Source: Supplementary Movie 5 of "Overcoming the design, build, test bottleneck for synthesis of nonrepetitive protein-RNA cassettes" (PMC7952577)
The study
The authors measure how the coat proteins of phages MS2, PP7 and Qβ (MCP, PCP, QCP) bind thousands of RNA hairpin variants in bacteria, train a neural network on the scores, and use it to design RNA cassettes of ten different binding sites, which they test in living cells.

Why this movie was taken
It is one of the tests of a cassette whose ten sites were chosen from model predictions and were not in the experimental library (10xQβ-PP7 model). Human U2OS bone osteosarcoma cells were transiently transfected with the cassette, under a CMV promoter, and with QCP fused to three blue fluorescent proteins (QCP-3xBFP). Blue is QCP-3xBFP, whether or not it is bound to RNA; grey is the transmitted-light (DIC) image. Single panel, one Z-plane, epifluorescence, 40x oil objective, 37 °C, 24-48 h after transfection. 60 frames; the methods give 30 s between frames for the time-lapse movies. No clock or scale bar is printed.

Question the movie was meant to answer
How is the QCP-3xBFP signal distributed in a cell given this cassette, and how does it behave over time relative to features in the DIC image?

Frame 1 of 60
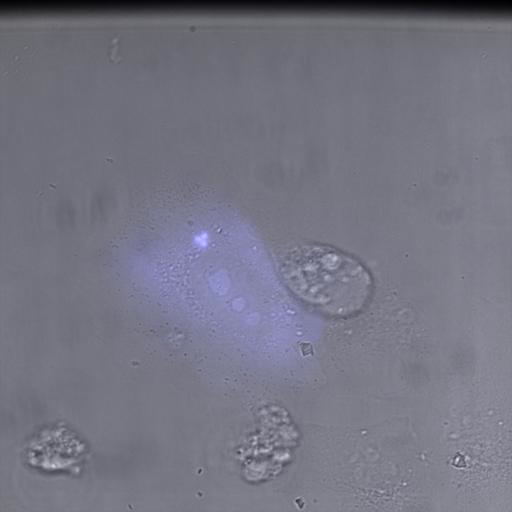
The transfected U2OS cell is running a two-part RNA-tagging system. The CMV promoter drives transcription of a cassette RNA carrying ten different hairpins, while QCP-3xBFP is made on cytoplasmic ribosomes. Coat proteins of this family bind hairpins as dimers, so a working cassette should gather many BFPs on one molecule and stand out as a spot above the unbound pool. The test is whether sites chosen by the model do this in a human cell.

One flat, spread cell expresses the fusion strongly. QCP-3xBFP fills its cytoplasm, probably mostly as protein not held in large assemblies. The nucleus is somewhat dimmer, and within it three compact bodies, two round and one larger with a blunt corner, carry more signal than the surrounding nucleoplasm; they are nucleoli by shape and position. The fusion therefore seems to reach the nucleus, and may be retained in nucleoli by their abundant RNA or by properties of the fusion itself.

The brightest signal is a compact, three-lobed cluster that appears to lie in the cytoplasm just outside the nucleus, near granular organelles. It could be several cassette RNA-QCP complexes together, but aggregated fusion protein or a lysosomal deposit would look similar; one frame cannot decide. The rounded, vacuolated neighbour shows no clear BFP and is probably untransfected; two shrunken, granular cells look unhealthy or dead.

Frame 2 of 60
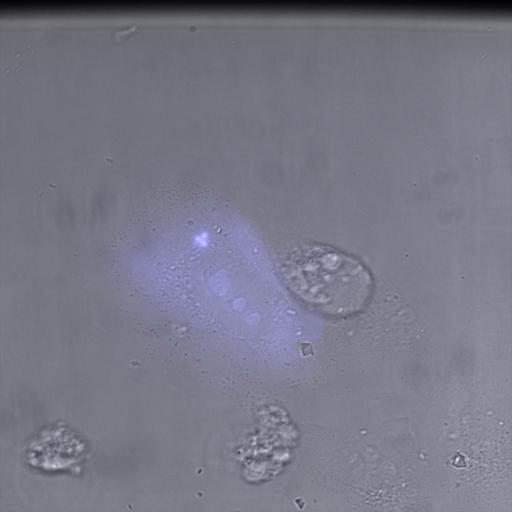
The QCP-3xBFP cluster holds its place over this interval, about 30 s, keeping its lobed outline and its position beside the nucleus. That is informative, because in other mammalian cells single mRNA-protein complexes usually diffuse a micrometre or more in this time. This body, a few micrometres across judged against the nucleus, is therefore probably a large assembly or one tethered to something, rather than one freely moving tagged RNA. Many cassette RNAs crosslinked by coat protein would fit, but so would an aggregate or a lysosomal deposit.

The cell around it is active: some small granules in the thin cytoplasm have shifted, and one bright granule near the cell's lower margin has moved noticeably, perhaps by motor transport. The cluster does not share this movement.

The nucleolar and diffuse cytoplasmic pools look unchanged, as expected if synthesis, decay and nuclear exchange are near balance, though 30 s is too short to test that.

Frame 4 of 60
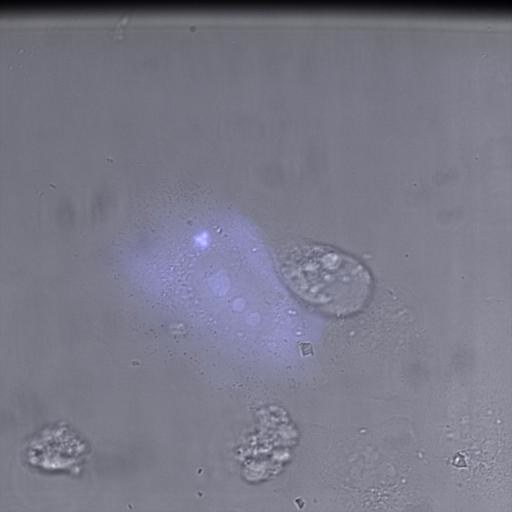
The QCP-3xBFP cluster stays anchored for another minute while organelles around it keep moving. Its lobes remain together, and it keeps its spacing from the nucleoli and from the refractile granule next to it, whereas small granules in the surrounding cytoplasm rearrange. The cytoplasm is therefore not generally frozen, so the immobility probably comes from the cluster's size, tethering or confinement. No lobe visibly splits off, and no separate moving BFP spot is evident. A stable RNA-protein assembly would behave this way, but so would aggregated fusion protein or a lysosomal deposit, so immobility alone does not show RNA binding.

The three nucleoli hold their enrichment, so the nuclear pattern is stable over this interval, although individual QCP molecules could still be exchanging.

The rounded neighbour shifts its vacuoles and granules, suggesting it is alive despite its shape. The two shrunken cells barely change, which fits the earlier reading that they are dead or dying.

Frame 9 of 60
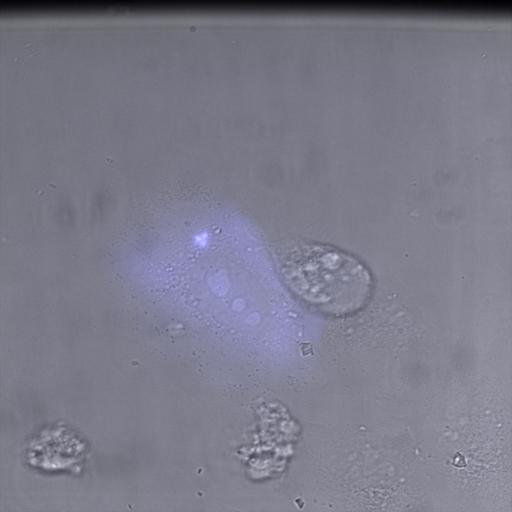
The QCP-3xBFP cluster has now stayed in place for about four minutes since the movie began, with its lobes together and no spot splitting off or joining. Over this interval, about 2.5 min, small organelles beside and below the nucleus keep rearranging, probably by motor-driven and random motion. The cluster's persistence strengthens the case for a large or tethered body, but still does not separate crosslinked cassette RNA from aggregated fusion protein or a lysosomal deposit.

The nucleoli keep their enrichment and spacing, so the nucleus neither drifts nor turns noticeably, and the cluster's fixed distance from it is not due to both moving together.

The bright particle at the cell's lower margin changes outline repeatedly with little net travel. It is probably tumbling while loosely attached, so motor transport, suggested earlier, now looks less likely. The shrunken cell nearest the transfected cell also slowly alters its outline, unlike the other; late blebbing or passive rocking could explain this.

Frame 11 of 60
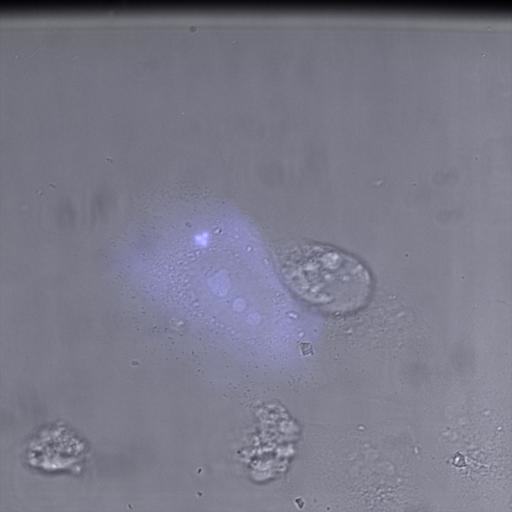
The transfected cell keeps its QCP-3xBFP cluster in place for another minute while organelles move around it. The lobes shift slightly relative to one another or come into sharper focus, but none leaves, and the cluster keeps its spacing from the nucleoli and the refractile granule beside it. Such small changes could be slight internal motion or rotation of a flexible assembly, or a small change in focus, so they do not show that its parts are exchanging.

Along the border facing the rounded neighbour, refractile granules now appear at positions where none was evident a minute ago. They probably are vesicles carried along microtubules or moving into the focal plane. They carry no distinct BFP spot, so organelle traffic is not visibly transporting tagged RNA here.

The nucleolar and diffuse pools hold their pattern. The particle at the lower margin becomes more compact with little travel, in keeping with the tumbling suggested earlier.

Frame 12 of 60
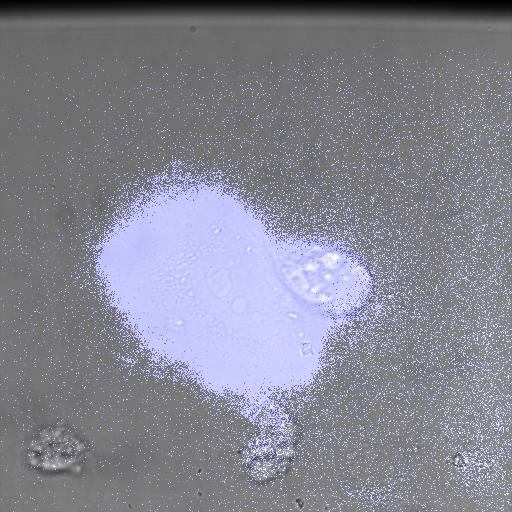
The transfected cell probably did not change its QCP-3xBFP content over these 30 s. Signal rises abruptly across the whole cell and as noise in cell-free areas, so the BFP display scale or exposure has changed; synthesis or release from the cluster could not do this. The cluster, and any BFP contrast between nucleus and cytoplasm, cannot be read here.

DIC still shows the cell intact, with two nucleoli outlined where the BFP-enriched bodies lay, supporting their identification as nucleoli. The refractile granule that neighboured the cluster also stays put, while no distinct refractile body is evident at the cluster's last position. That weakly disfavours a dense, granular deposit, although the saturated overlay mutes DIC contrast.

The rounded neighbour, the nearer shrunken cell and faint cells at the field's edge now show signal above background. Autofluorescence or glare is likely, so this does not establish expression; low expression in the neighbour remains possible.

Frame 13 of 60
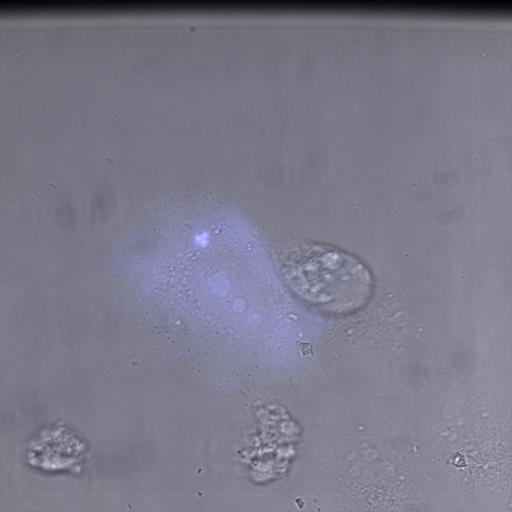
The transfected cell has kept its QCP-3xBFP distribution through the interval. The cluster, three nucleoli and dimmer nucleoplasm reappear where they were before the saturated frame, which supports a display or exposure change rather than a burst of synthesis or release. About six minutes into the movie, the cluster still has its compact lobes and its spacing from the adjacent refractile granule. That persistence fits a large or tethered assembly, but still not specifically one held together by cassette RNA.

Two of the BFP-enriched nuclear bodies match the rounded outlines seen in DIC 30 s ago, strengthening their identification as nucleoli. Binding to abundant nucleolar RNA could retain the fusion there, though this movie does not test it.

The rounded neighbour and the faint, spread cells beyond it again show no distinct BFP, so they express little or none. The tumbling particle at the lower margin is a compact spot in both frames. A separate square-edged body beside the cell's tip keeps its place and outline, so it is probably a crystal or debris rather than an organelle.

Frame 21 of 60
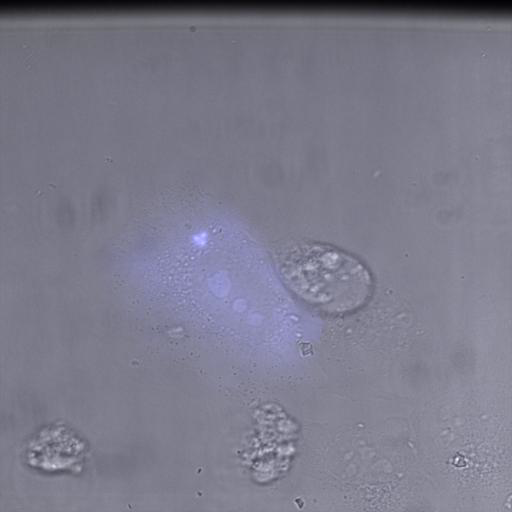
The QCP-3xBFP cluster stays beside the nucleus through these four minutes, about ten minutes into the movie, and hardly turns. Its three lobes keep their directions to within a few degrees, stay together and show no fusion or escape; the whole body shifts by only a fraction of the distance between lobes. In a cytoplasm where granules rearrange throughout, this points to a large body held by a tether or by crowding. Joined RNA-protein particles, aggregates or clustered lysosomes could all do this.

The refractile pair beside the cluster is separating: its dark body stays where it was, while its bright partner, probably a vesicle, slides slowly toward the cluster. The movement is far slower and steadier than that of nearby granules, so slow drift or gentle pulling is likelier than motor-driven runs. Round refractile vesicles beside the nucleus become more distinct and rearrange, through traffic, slight focus drift or both. None carries a separate BFP spot.

The tumbling particle at the lower margin opens from a compact spot into an elongated, striped form within 30 s and keeps it. It is the same particle in a new orientation, which fits loosely attached debris.

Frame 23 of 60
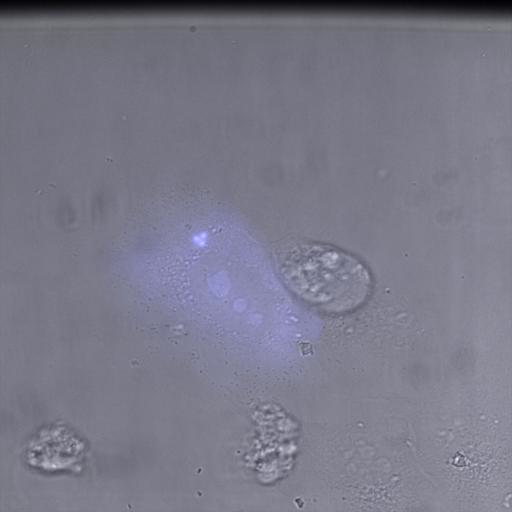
The QCP-3xBFP cluster keeps both its place and its orientation over this minute. Three lobes remain side by side, with none leaving and no separate BFP spot appearing. A freely suspended body would be expected to tumble, so this continued stillness again suggests a large body held by a tether or crowded cytoplasm. The lobes look somewhat better separated, but nucleolar edges sharpen while vesicles beside the nucleus lose contrast, so a slight focus shift explains this as well as real loosening would. Neither adds evidence for or against cassette RNA in the cluster.

The three nucleoli keep their enrichment and spacing, so the nuclear pool still looks steady. Small vesicles continue to rearrange without visible BFP cargo.

The tumbling particle near the cell's edge becomes shorter and less regular in the last 30 s, as expected if it is debris rocking on a loose attachment.

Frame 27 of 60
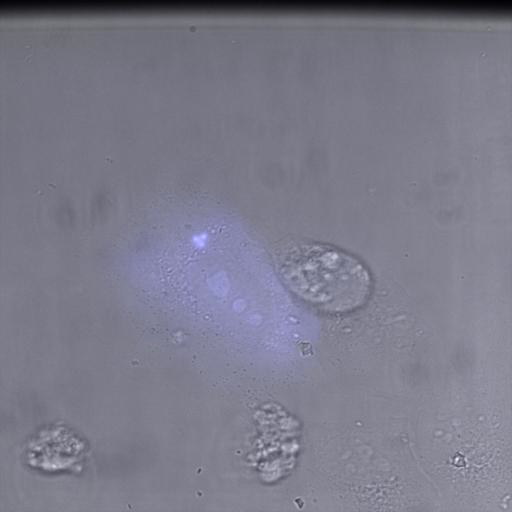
The transfected cell holds its QCP-3xBFP cluster at the nuclear edge for another two minutes, to thirteen minutes into the movie. The three lobes remain joined and their directions change by only a few degrees, which could be a small rocking motion or a change of focus. No lobe leaves or fuses, and no separate BFP spot appears.

The cytoplasm stays active around it. Small granules next to the cluster rearrange and spread toward the cell edge, while the bright vesicle that left the refractile pair continues its slow approach to the cluster. A refractile granule becomes visible below the nucleus and then persists, probably a vesicle that arrived or entered the focal plane. None carries visible BFP. The cluster therefore takes no visible part in this traffic, perhaps because of its size or a tether, though this still does not identify what holds its parts together.

The nucleolar pool keeps its pattern.

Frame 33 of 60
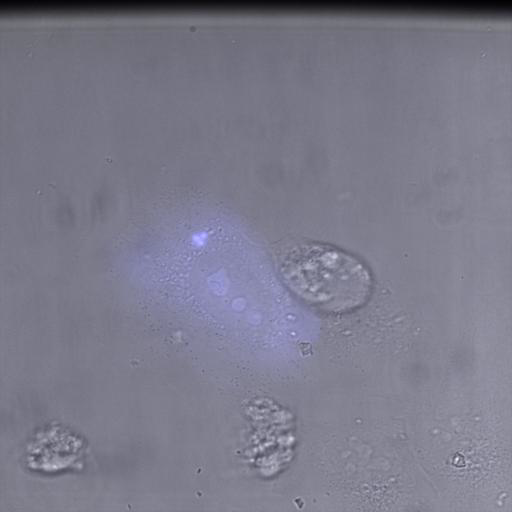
The transfected cell still holds its QCP-3xBFP cluster beside the nucleus, about sixteen minutes into the movie. The three lobes stay joined while their outline changes slightly, again within what rocking or focus could produce. A smooth region around the nucleoli now stands out against the granular cytoplasm and probably marks the nucleus. The cluster lies just outside it, which supports a cytoplasmic body rather than a transcription site, where newly made cassette RNA could also gather coat protein. It does not separate tagged RNA from aggregate or lysosomal deposit.

The bright vesicle beside the cluster has drawn closer to its nearest lobe, without gaining a BFP spot. The granules flanking the nucleus keep rearranging. The granule below the nucleus that I called persistent loses its distinctness early in the interval, so it moved away or left focus. The nucleoli keep their enrichment, although all pools are slightly dimmer than at the start, as gradual bleaching would produce.

The nearer shrunken cell shifts toward the transfected cell within about two minutes and then stops, while the other stays put. This is local movement, probably a loosely attached cell partly pulling free or changing shape.

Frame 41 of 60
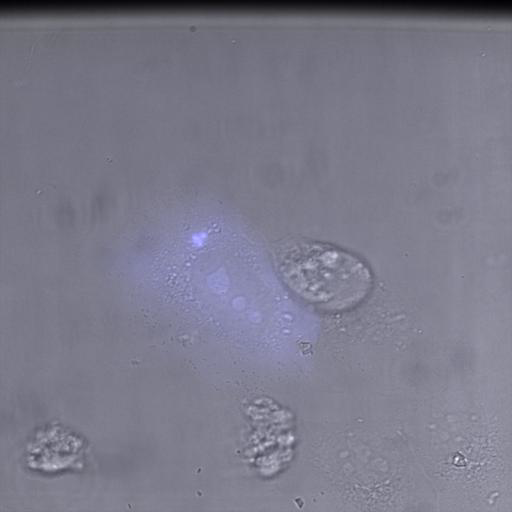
The transfected cell keeps its QCP-3xBFP cluster beside the nucleus for another four minutes, to about twenty minutes. Its three lobes stay joined in nearly the same orientation, which supports a tether or confinement. The granules just outside it become a clearer row of rounded vesicles, and the one that has been approaching now lies close beside the nearest lobe. The cluster and these vesicles may therefore share a quiet perinuclear pocket. In other mammalian cells, misfolded protein and lysosomes can gather near the centrosome, so aggregate or lysosomal deposit stays as plausible as crosslinked cassette RNA.

The two refractile bodies beyond the third nucleolus look larger and more ring-like and shift only slightly. Vesicles in the faint spread cells also gain clearer rims, so slight focus drift is more likely than swelling. None gains a BFP spot.

The BFP pools keep their pattern but have dimmed since the start: nucleoli and nucleoplasm by roughly a tenth or less, cytoplasm by about a fifth and the cluster by about a quarter. A gradual fade of every pool points to bleaching rather than movement of fusion between compartments. The nearer shrunken cell has stopped moving, so its earlier shift was not sustained migration.

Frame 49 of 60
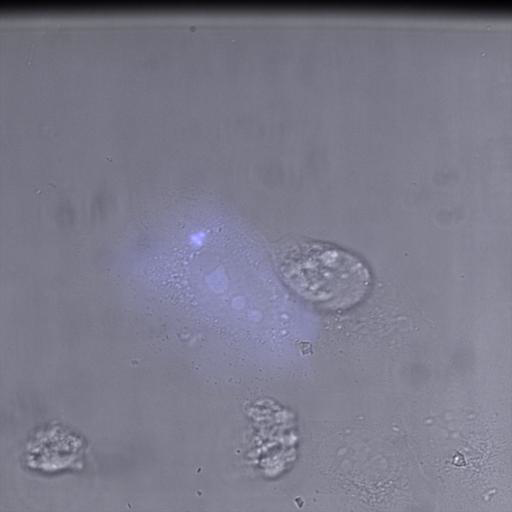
The transfected cell keeps its QCP-3xBFP cluster beside the nucleus to about twenty-four minutes, and one vesicle stays with it. The lobes remain joined in nearly the same orientation and no BFP spot leaves. The row of rounded vesicles just outside the cluster thins to a few small granules, but the one closest to the cluster, which had approached over the preceding minutes, remains beside its lobe. The more distant vesicles therefore moved off or left focus, while cluster and nearest vesicle did neither. They may be attached, or simply confined in the same pocket; neither shows what the cluster is made of, and its RNA content is still untested.

The two ring-like bodies beyond the third nucleolus hold their positions but become smaller and more compact. With vesicles elsewhere also changing contrast, focus drift explains this better than shrinkage.

The nucleolar and diffuse pools continue their slow, shared fade while keeping their pattern, so the cell shows no visible redistribution of the fusion between compartments.

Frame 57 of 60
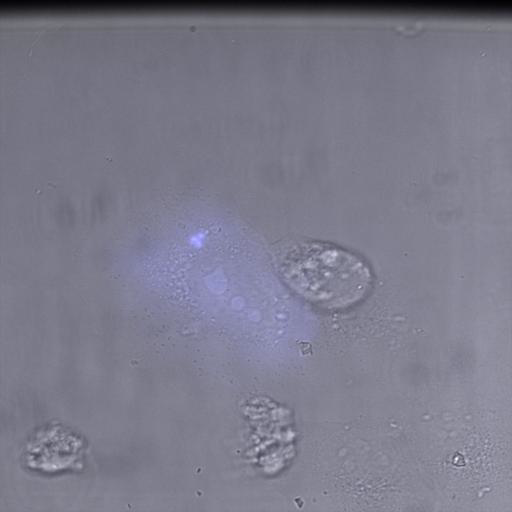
The transfected cell keeps its QCP-3xBFP cluster beside the nucleus to about twenty-eight minutes, with three lobes joined and no BFP spot leaving. The lobes look slightly more distinct, but no more than a small rotation or focus shift would produce. The vesicle beside the nearest lobe is still there and keeps its close spacing as the cluster edges sideways by a small fraction of its width. This supports a shared pocket or a loose attachment between the two.

Granules flanking the nucleus keep rearranging without visible BFP cargo. One of the two bodies beyond the third nucleolus becomes a wider ring again, while its neighbour stays small. Because they differ, vesicle remodelling or movement in depth is possible as well as focus drift.

The nucleolar and diffuse pools keep their pattern, a little dimmer than in the first minutes. A long-lived, confined body matches what the movie shows, but whether cassette RNA holds it together would need direct RNA labelling, together with cells expressing the fusion and a non-binding cassette.

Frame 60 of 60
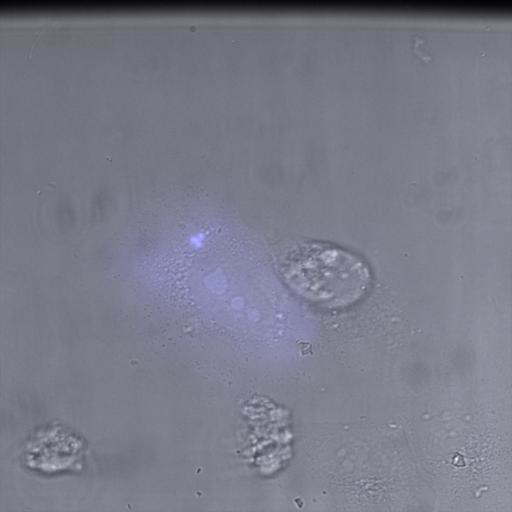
The transfected cell ends the movie with its QCP-3xBFP cluster still beside the nucleus, after nearly thirty minutes. Its three lobes remain joined with almost the same orientation, and no BFP spot leaves. The wide ring beyond the third nucleolus becomes compact again during this interval, and the body below the nucleus also loses its broad outline. Such quick reversals favour movement in depth or focus drift over the lasting vesicle remodelling I allowed for. Granules flanking the nucleus keep shifting without visible BFP cargo.

Across the movie, the cell keeps the fusion in three places: diffuse, nucleolar, and in one long-lived body that scarcely turns and does not travel with the organelles. All three fade slowly, nuclear pools by about an eighth, cytoplasm by a fifth and the cluster by roughly a third, probably mainly through bleaching. The lobe facing the neighbouring vesicle ends slightly farther from the other two, so the body may loosen a little without coming apart. Many cassette RNAs crosslinked by coat-protein dimers would explain it, but aggregate or lysosomal deposit remains possible. Persistence in one cell therefore fits, but does not prove, that the model-chosen sites bind QCP here.

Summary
The transfected U2OS cell should transcribe a ten-hairpin RNA while making QCP-3xBFP. In this coat-protein family, dimers bind hairpins, so a working cassette should gather many BFPs and stand out above the unbound fusion. From the start, the cell holds the fusion in three pools: diffuse, mainly cytoplasmic; enriched in three nucleoli; and concentrated in a three-lobed cluster just outside the nucleus. The cluster stays there to the end (29.5 min) while nearby granules rearrange within minutes. It scarcely turns: its lobes keep their directions to within about 15 degrees, so it is probably large, tethered or confined. No lobe leaves or fuses, although one ends slightly farther from the other two. A DIC vesicle without visible BFP slides slowly up to that lobe and remains beside it. The whole-field brightening at 5.5 min was a display or exposure change. All pools fade gradually, nuclear ones by about an eighth, cytoplasm by a fifth and the cluster by roughly a third on the displayed scale, probably mainly through bleaching; the pattern does not change. Crosslinked cassette RNA, aggregated fusion or a lysosomal deposit could each form the cluster.

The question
The movie answers the descriptive question clearly for one cell, at 30 s resolution in one plane. QCP-3xBFP is diffuse, enriched in nucleoli, and brightest in one perinuclear cluster (frames 1, 11, 21, 41, 60). Relative to DIC features, the cluster keeps its place beside the nucleus and does not travel with the granules, which carry no visible BFP. Frame 12 matches two of the BFP-enriched bodies to DIC outlines; frame 33 places the cluster outside the probable nuclear region. Whether the model-chosen sites bind QCP is only partly addressed. In the paper's control (Movie 6, QCP-BFP with a non-binding cassette), the main expressing cell shows diffuse and nucleolar signal but no comparably bright cluster. That fits cassette-dependent clustering, but it is one cell against one, and neither has an RNA label.

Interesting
The nucleoli hold more fusion than the nucleoplasm throughout. The control cell shows this too, so it does not need these binding sites. In Movie 3, MCP-BFP is enriched in nucleoli while QCP-mCherry in the same nucleus is not, so the BFP tag may contribute as much as RNA binding by QCP. The enrichment is quite certain, its cause unknown. 3xBFP alone and an RNA-binding mutant would separate these.

The cluster's lobes stay joined for nearly 30 min without rounding into one body. This suggests gel-like or solid material, or separate membrane-bound bodies. Phage hairpin RNAs with coat protein form gel-like granules in vitro, and puncta in bacteria that need the hairpins (PMC9649756), so a gel is plausible. I am moderately sure of the persistence, but not of the material. Photobleaching recovery, RNA FISH, and LAMP1 or aggresome markers, with and without the cassette, would test it.

The same cassette with PCP-GFP (Movie 4) gives many separate cytoplasmic spots that rearrange within minutes, unlike this single, nearly rigid body. The coat protein, its expression level or the particular cell could explain this. Imaging both coat proteins in one cell with the cassette would tell.

